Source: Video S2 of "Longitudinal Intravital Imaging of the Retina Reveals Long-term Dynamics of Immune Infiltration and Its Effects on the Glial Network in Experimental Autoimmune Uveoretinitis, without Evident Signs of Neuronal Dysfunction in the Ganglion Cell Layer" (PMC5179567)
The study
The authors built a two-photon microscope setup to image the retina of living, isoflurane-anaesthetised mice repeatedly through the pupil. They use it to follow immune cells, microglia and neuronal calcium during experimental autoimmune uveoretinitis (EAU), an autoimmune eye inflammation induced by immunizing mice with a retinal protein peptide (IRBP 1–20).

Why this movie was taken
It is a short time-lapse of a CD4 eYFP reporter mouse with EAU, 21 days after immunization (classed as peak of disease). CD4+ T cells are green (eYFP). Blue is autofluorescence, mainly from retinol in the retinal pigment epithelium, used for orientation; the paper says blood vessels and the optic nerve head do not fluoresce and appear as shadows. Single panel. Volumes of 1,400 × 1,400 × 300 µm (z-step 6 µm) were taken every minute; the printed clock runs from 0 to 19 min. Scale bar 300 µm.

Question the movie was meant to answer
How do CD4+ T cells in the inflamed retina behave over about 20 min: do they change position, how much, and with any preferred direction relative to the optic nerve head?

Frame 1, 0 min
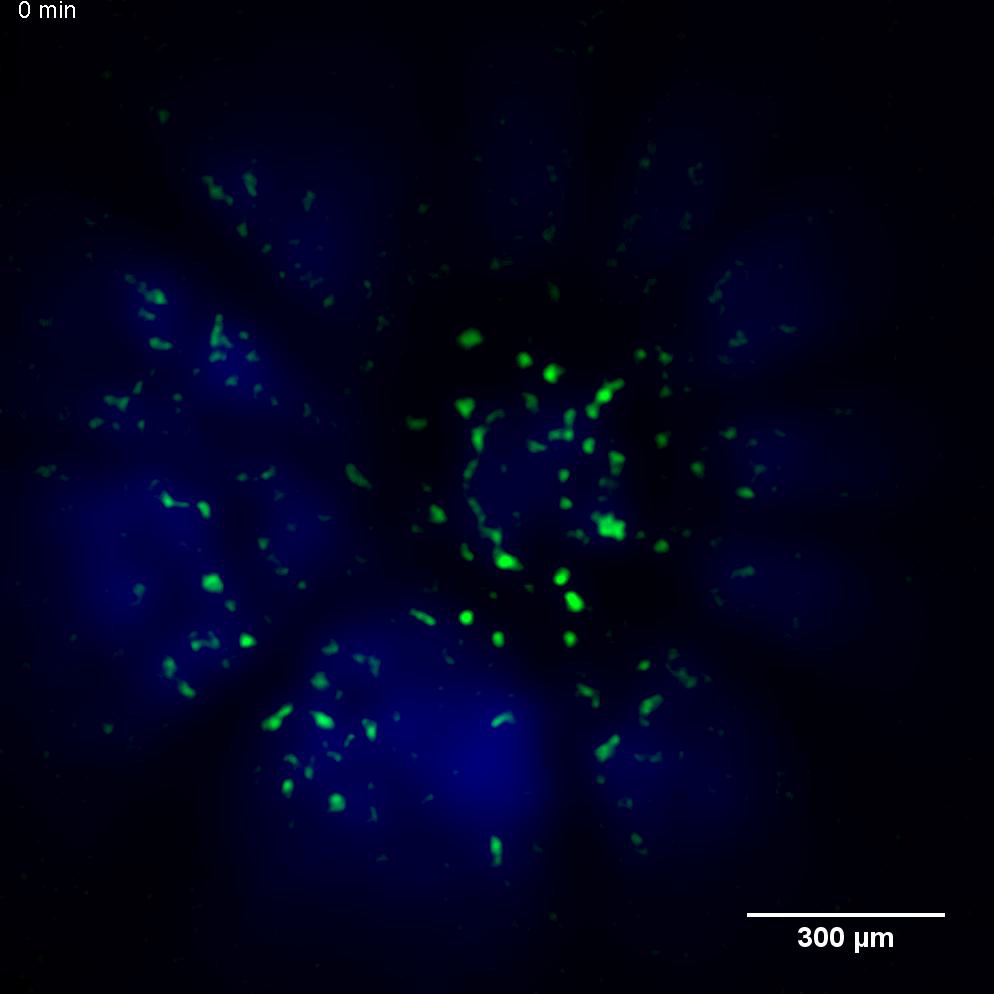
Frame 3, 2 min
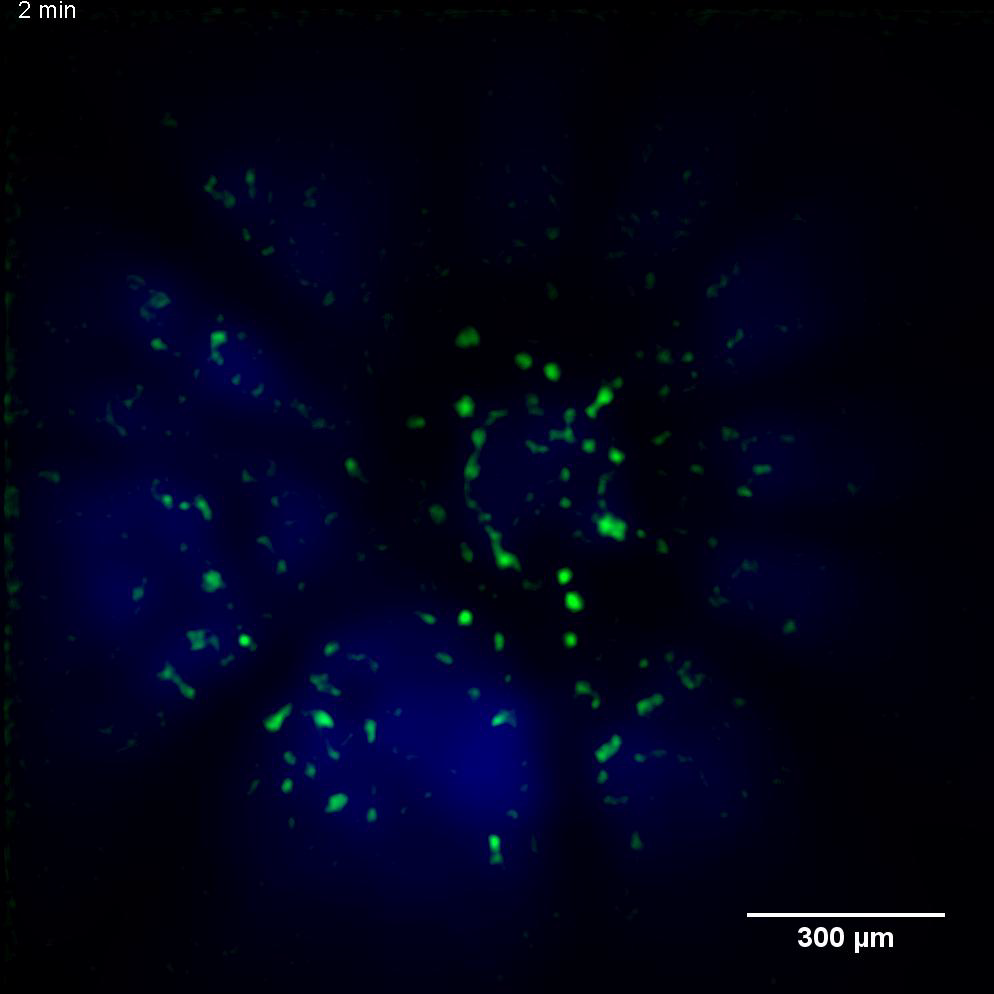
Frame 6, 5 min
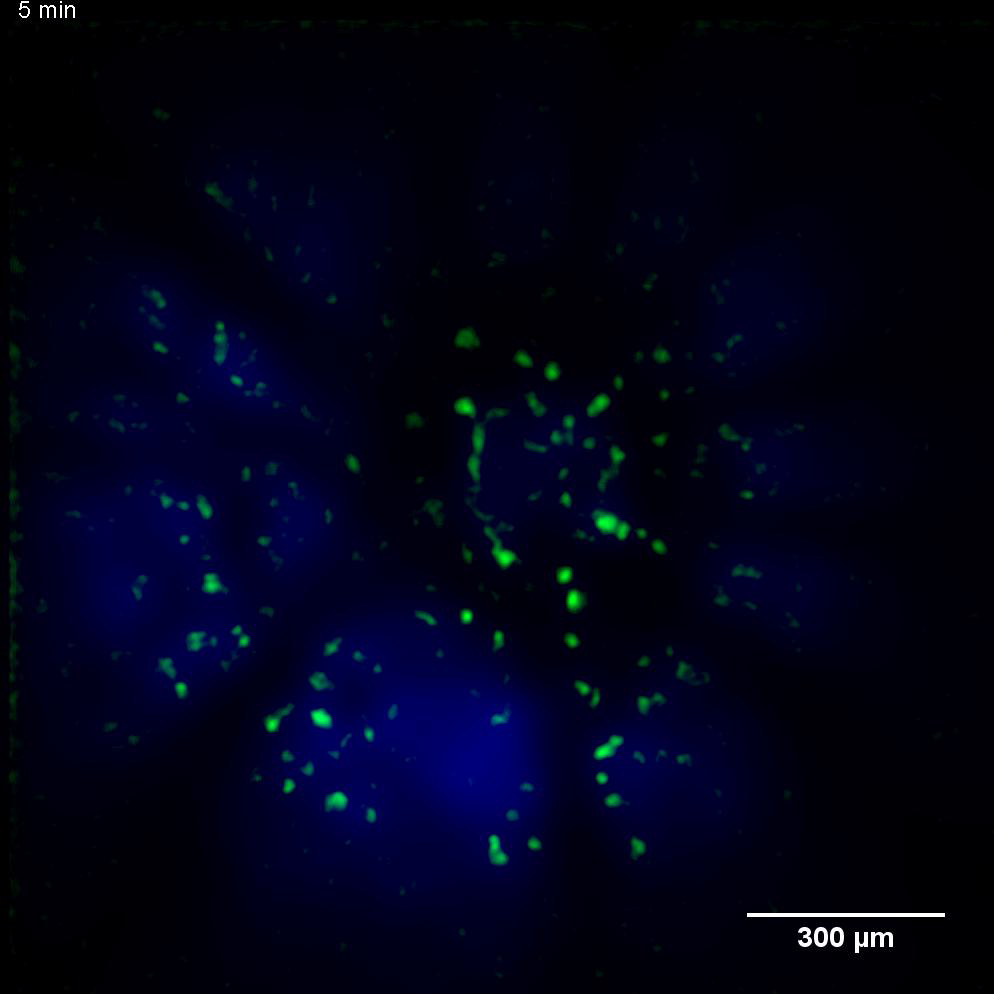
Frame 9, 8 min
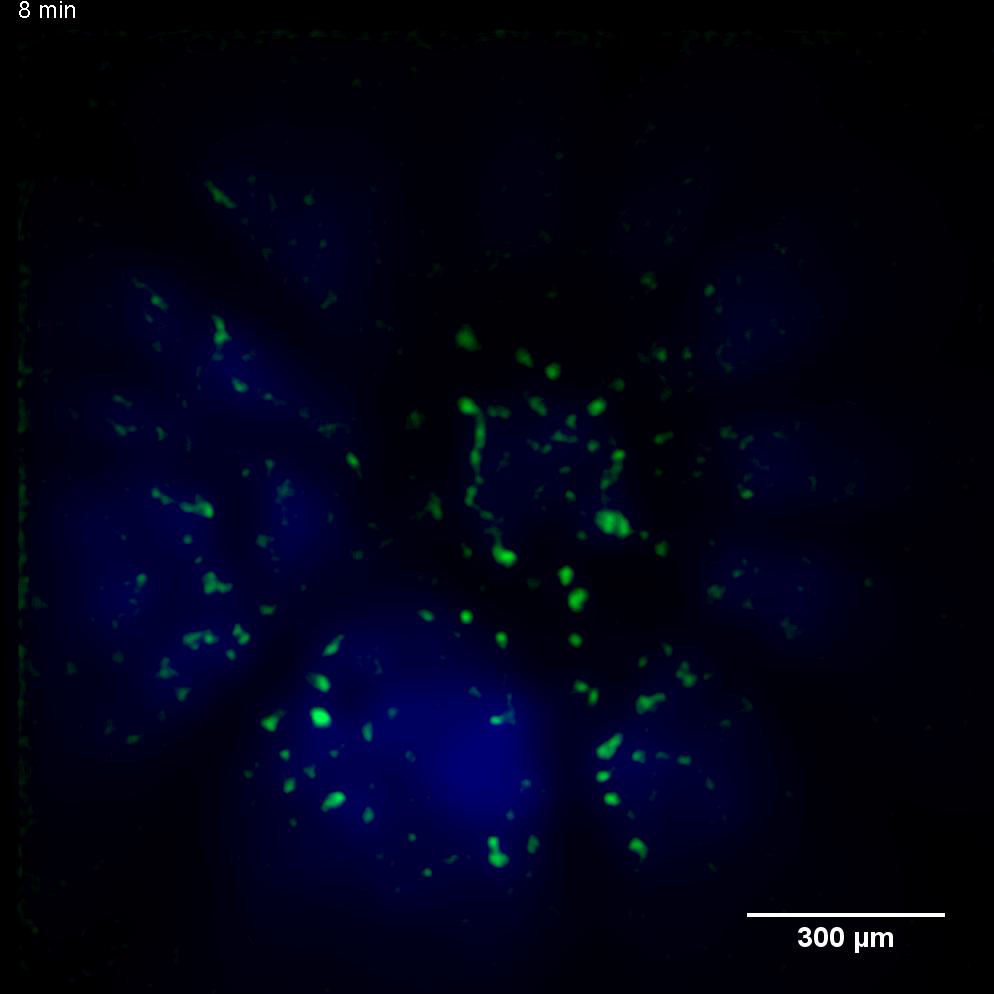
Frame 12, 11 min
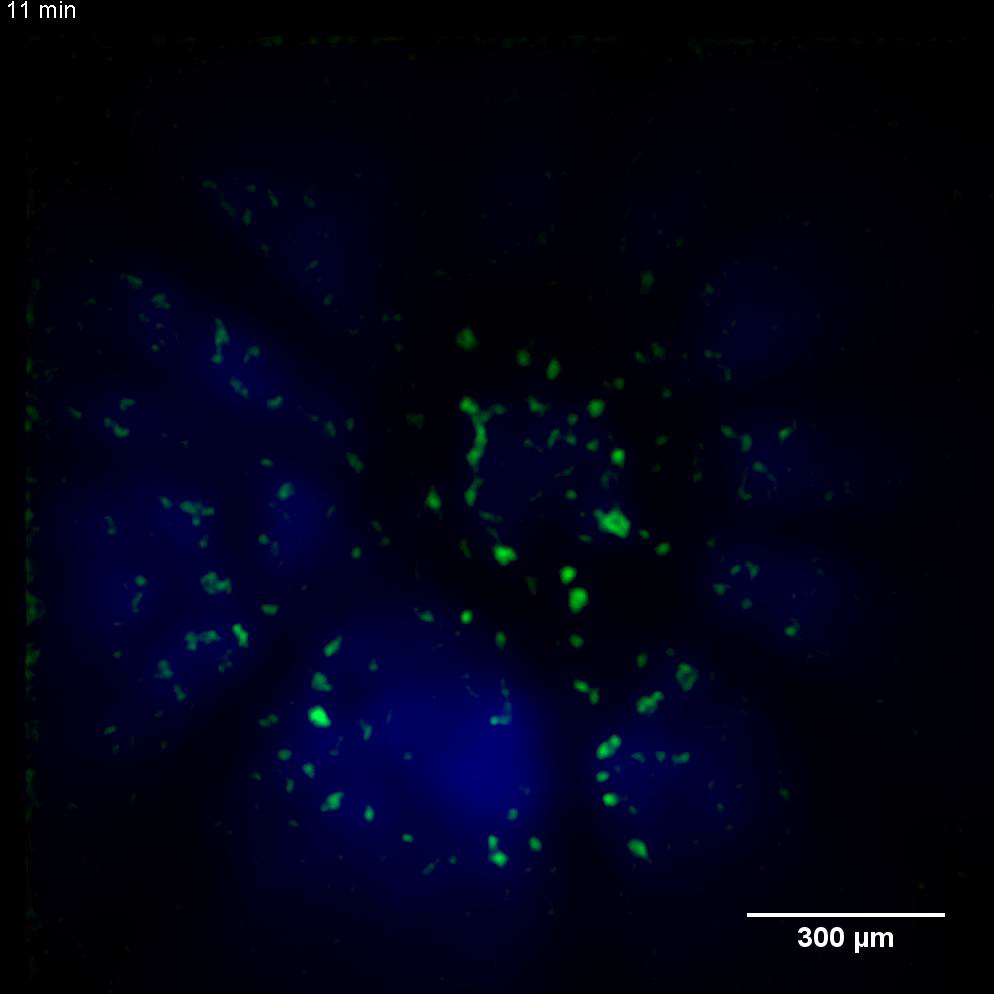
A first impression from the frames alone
CD4+ T cells at peak disease stay anchored while protruding and retracting. Seen: most bright cells keep their sites for 19 min while tails, lobes and processes come and go. One outer cell repeatedly extends processes on the side away from the nerve head without its body following. Known: effector T cells in other inflamed tissues often crawl several µm per minute, and antigen recognition or strong adhesion can arrest them. Inference: the protrusion machinery is active but is uncoupled from net traction. The restraint could be antigen contact, integrin adhesion or confinement by the tissue. A shared arrest across the nerve head and outer retina would be notable if vessel-bound and parenchymal cells both contribute.

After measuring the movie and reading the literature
Retinal T cells stay put but change shape
In an inflamed mouse retina, the 29 brightest-tracked CD4-reporter objects all stayed within about 22 µm of their starting points for 19 minutes while many slowly changed outline; the paper already calls the cells 'mostly sessile', and the movie cannot show what holds them.

The first reader saw bright CD4-reporter cells holding their sites for 19 minutes while tails and lobes came and went, and inferred anchored T cells with active but uncoupled protrusion.

The tests that the inference needs cannot be run here: the movie has no vessel dye, antigen, calcium or adhesion readout. The count also limits the observation. Of the 34 brightest starting objects, 19 could be tracked to the end; 15 faded, merged or were lost. Dim cells have no verdict, since synthetic dim cells were lost within about five frames whether still or moving.

Within that limit the staying put is real. All 29 full tracks ended within 22 µm, with a median of 10.2 µm. None of 82 longer tracks went beyond 30 µm, and the median displacement rate was 0.59 µm/min. Bright synthetic crawlers at 2–7 µm/min were recovered, and shared drift is not the cause. The cells are not strictly fixed: their positions spread slowly over time. There was no outward trend, 11 outward and 18 inward.

Shape change is partly real. In 13 of 18 outlined objects the change is ordered in time, which random frame noise would not give. Most of the change, however, is already there after one minute, and slow focus drift or neighbouring cells could also give order. The named outer cell brightens several-fold; its outward bias is seen in faint material only, part of it as separate spots. Objects have a median half-maximum width of 18 µm, so one object need not be one lymphocyte.

Video S3 repeats both features, with 34 of 35 tracks under 10 µm and 18 of 31 outlines changing in order. But CX3CR1 cells before disease onset do so too, 76 of 78 and 41 of 52. Stasis with a changing outline therefore says little about T-cell arrest.

The best account is ordinary low motility with local shape change. The paper already says so: the cells are 'mostly sessile' (Figure 2E,F), displacements average about 6 µm (Figure 2J), and Figure 2F shows an arrowed cell changing outline in place. The authors suggest missing collagen tracks. Antigen-dependent CD4 arrest is published for the pancreas, with a blocking test. What remains is a shape measurement of modest value.

One caution: by eye, Video S2 matches the day 28 panel of Figure 2A and Video S3 matches day 21, so the labels may be exchanged.

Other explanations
1) Imaging effects make the shape change. For: dissimilarity is 0.26 already at 1 min; brightness drifts in many cells; same in Video S6; axial resolution 11–16 µm. Against: frame-independent noise rejected in 13/18; 7/8 with stable brightness still change; ratio unrelated to brightness change (r -0.04). As the main cause 30%; as a contributor near certain. Slow focus or tilt drift is not excluded.
2) Small neighbouring or overlying cells join and leave a stationary body. For: separate spots near the named outer cell, wide objects, 300 µm projection. Against: some lobes look continuous with the body. About 30% for the named cell.
3) Anchoring by antigen contact, integrins or confinement with uncoupled protrusion (first reader). For: compatible with low displacement; MHC II-dependent CD4 arrest is known elsewhere. Against: no readout; also seen in pre-onset CX3CR1 cells. About 15%, untested.
4) Lack of collagen tracks (authors), or anaesthesia or light exposure. Not tested; the authors report CX3CR1 cells at about 10 µm/min in their preparation, against a global block.
5) Movement in depth or replacement of cells at one site. Not excluded, mainly for dim cells and the 15 lost bright ones. About 15% as the explanation of apparent stasis.

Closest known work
Nearest: PMC5179567 (opened; source). Same: low displacement of the same kind of cell, with outline change visible in Figure 2F. Left over: only the measurement that outline change is slow and ordered in 13/18 bright objects here, not specific to CD4 cells.
PMC5778106 (opened, passages): CD4+ arrest in inflamed pancreas, MHC class II-dependent. Same idea as the first reader's antigen explanation; differs in organ, known antigen specificity, faster cells (about 5 µm/min exocrine, 3.5 in islets) and an actual blocking test.
PMC5705559 (opened, passages): activated CD4 cells restricted in resting ear, more motile in LPS-inflamed ear; arrest threshold 2 µm/min; different tissue and direction.
Not opened, search openings only: PMC4268825, PMC7694901, PMC6743022, PMC3206448, PMC7393769.

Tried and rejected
Fixed-threshold protrusion length: confounded by several-fold brightening, and some tracings merged with background (areas about 10,000 µm², discarded). Shared drift: rejected. Blue channel as drift reference: rejected, it jumps in about 2 px steps. Tracker blindness: rejected for bright cells, but upheld for dim ones. Outward protrusion as a population bias: not supported in seven measured cells; one seed swapped between two bodies. Pure frame-independent noise: rejected by shuffling in 13/18. Disease or CD4 specificity: not supported (Video S6).

